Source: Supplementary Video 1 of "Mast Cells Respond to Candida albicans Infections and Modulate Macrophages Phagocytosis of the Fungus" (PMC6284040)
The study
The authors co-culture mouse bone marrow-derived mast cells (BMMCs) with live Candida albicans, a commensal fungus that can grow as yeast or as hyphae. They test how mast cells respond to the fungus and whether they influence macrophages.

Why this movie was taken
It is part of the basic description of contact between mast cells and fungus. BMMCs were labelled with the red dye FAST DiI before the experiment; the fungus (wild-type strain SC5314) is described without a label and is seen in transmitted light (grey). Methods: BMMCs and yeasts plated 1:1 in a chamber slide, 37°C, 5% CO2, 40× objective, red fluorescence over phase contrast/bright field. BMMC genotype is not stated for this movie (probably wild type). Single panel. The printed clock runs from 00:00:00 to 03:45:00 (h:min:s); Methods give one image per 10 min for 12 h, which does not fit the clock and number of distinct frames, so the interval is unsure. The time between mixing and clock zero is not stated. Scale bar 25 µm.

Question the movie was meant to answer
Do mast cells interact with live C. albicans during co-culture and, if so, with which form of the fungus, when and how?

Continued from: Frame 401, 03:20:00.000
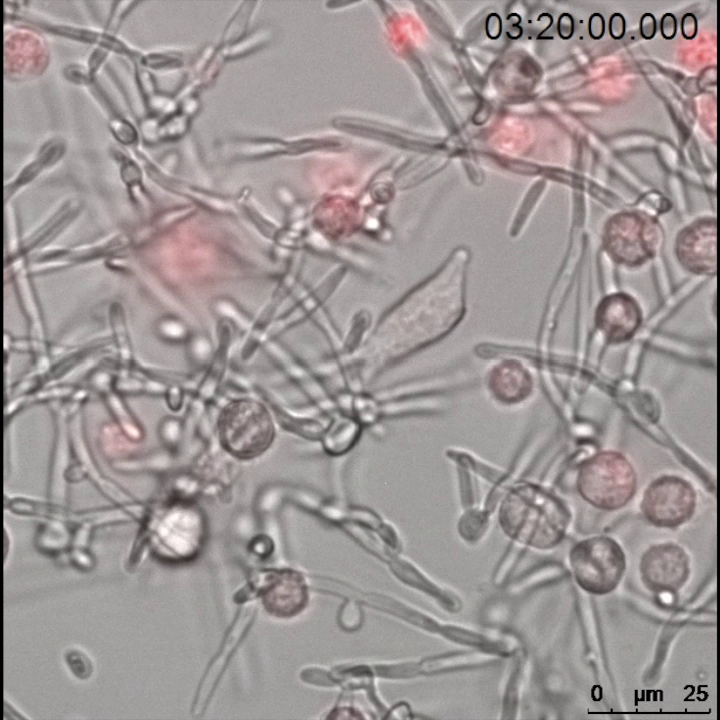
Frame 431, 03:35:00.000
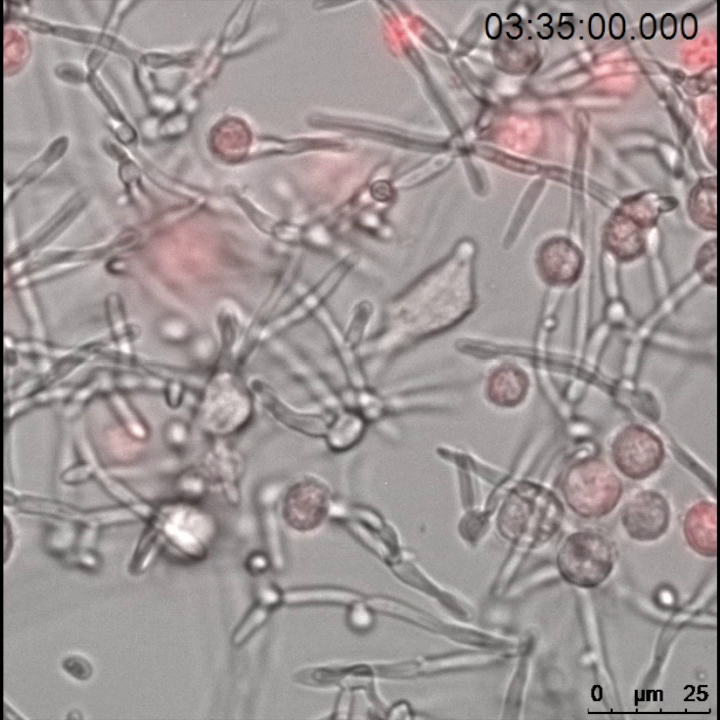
One mast cell among the hyphae changes state abruptly, a second case of the clearing seen at 01:50. It is the cell that had left the curved germ tube: round and granular at 03:20, by 03:25 its margin roughens and bulges, and by 03:30 it turns pale, loses its granular texture and some of its DiI signal while shifting a few micrometres. It remains pale at 03:35. A shape change before clearing makes focus alone less likely. Degranulation or membrane damage would fit. In other work hyphae growing against human mast cells made the membrane collapse with loss of DiI (PMC4507480), and the hyphal toxin candidalysin lyses mononuclear phagocytes (PMC6189146), but no reporter here separates these. The curved hypha beside it now shows a free, intact tip.

Other attachments remain reversible. One mast cell releases a branched filament base intact and reaches another hypha about 18 µm away; another leaves its yeasts, travels nearly 30 µm, then slows at a filament end, probably drifting until it adhered.

The marked cell mainly broadens, its apex gaining only about 2 µm, so spreading has replaced forward crawling. Exposed Candida tips still gain 4–5 µm.

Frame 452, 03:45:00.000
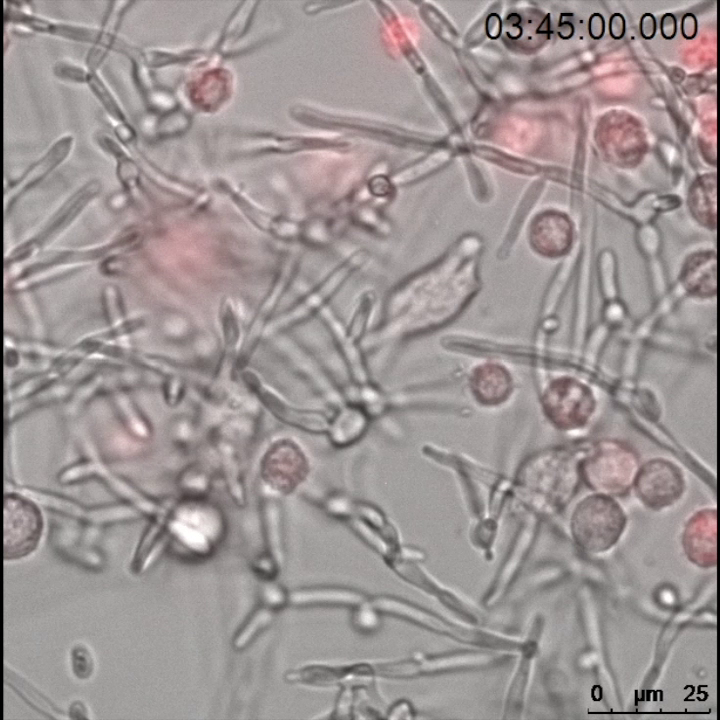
A third mast cell abruptly loses its optical density, this time within about five minutes. The large granular cell lying across hyphae is still round and sharply rimmed at 03:40, but by 03:45 it is pale and ragged, spreading toward the filament hub. Membrane damage, degranulation or rapid flattening could explain this. The cell that cleared at 03:30 then collapses into a thin, ragged sheet, which favours injury or spreading over granule release alone, though no viability or degranulation reporter was used.

Other contacts still break. The two cells at filament ends move off by roughly 8–11 µm, so any adhesion was brief. One mast cell leaves its branched filament as a single round body, exposing it intact, so its earlier lobes were the filament crossing it. A uniform cell gains pale patches on reaching the hub, again fitting overlap.

The marked cell narrows and notches its edge while its apex gains about 2 µm. Candida tips gain about 3 µm in ten minutes, so the movie ends with most hyphae growing on despite contact, the one capped side branch still short, and complete engulfment unproven.

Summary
Mast cells meet a fungus that outgrows them: Candida filaments lengthen by polarised tip growth while mast cells adhere to them, spread or let go. Germ tubes and some mast cell contacts are present at 00:00. By 00:25–00:40 one large mast cell has shifted onto a filament and stayed, while loose round cells drift past. A free DiI-labelled cell drifts to a hyphal tip at 01:10 and stays to the end, although the hypha emerges beyond it by 01:35 and grows on at about 0.25 µm/min. Another DiI-labelled cell is deformed along a hypha that advances across its border by 01:10. The large cell on its filament, marked by the authors' arrow, deforms around hyphae at 01:15–01:30, flattens by 01:50, becomes a kite by 02:10 and crawls while its tail holds the fungus at 03:00. Adhesion to wall ligands with actin remodelling would explain this, but neither was labelled. Most round cells' contacts remain reversible, exposing intact hyphae. Three mast cells clear abruptly, at 01:50, 03:30 and 03:45, and the small cell by the yeast chain fades gradually after 02:05, from degranulation, injury or flattening. Most Candida tips keep gaining roughly 0.2–0.4 µm/min, and germ tubes become a branching hyphal mesh by 03:45, so mast cells did not visibly stop filamentation overall.

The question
Partly answered. Mast cells do interact with live Candida. Contacts exist at 00:00 and extend to 03:45, chiefly with germ tubes and hyphae; mother yeasts are touched too. The clearest responses are lasting capture at a hyphal tip from 01:10, deformation around hyphae at 01:15–01:30, and stretching and crawling while attached at 01:50–03:00. Many other contacts are brief and may reflect drift. Preference for hyphae cannot be judged, because few unfilamented yeasts were available. Engulfment is unproven: the fungus is unlabelled, depth is unresolved, and 02:30–03:20 shows overlap mimicking uptake, including the one candidate for partial uptake, which left its germ tube intact by 03:05. In other work human mast cells internalised yeasts only occasionally (PMC4507480). Without fungus-free controls, the fungus cannot be confirmed as the cause of spreading.

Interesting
The three abruptly clearing mast cells then diverge: the first stays round and becomes strongly refractile by 03:45, the second collapses into a ragged sheet, and the third turns pale and ragged as the movie ends. In the first two the DiI signal falls by a third to a half, as expected if membrane is lost, although the brighter transmitted light may contribute. In human mast cells, hyphae reaching the cell from outside caused membrane collapse with dye loss in about 15–20% of cells (PMC4507480). The clearing is fairly certain, the cause is not. Propidium iodide, an annexin V or avidin probe and a candidalysin-deficient strain would separate routes.

One side branch slows when a DiI-labelled mast cell lands on its tip at 02:10: it gained about 5 µm in the twenty-five minutes before contact and only about 2–3 µm in the next fifty, and is no longer by 03:45. The mast cell may locally restrain the tip, but the branch also brightens as if tilting out of the focal plane, and hyphae held by other mast cells grow on, so confidence is low. Z-stacks with a fungal wall label would decide.

The brightest DiI-labelled cell, embedded in filaments, blurs mainly between 00:30 and 01:45 and then dims steadily, while another DiI-labelled cell stays sharp and loses only about a quarter of its signal. The growing mesh may lift this attached cell off the glass; local dye loss could add to it, but general focus drift or bleaching alone would not. Confocal z-stacks would test this.

An isolated ovoid yeast tumbles in place without a filament from 00:00 to 03:45 while its neighbours filament. It may be dormant, dead or hypha-resistant. The observation is secure, the explanation speculative. Viability dye and a hypha-specific reporter such as HWP1–GFP would distinguish these.

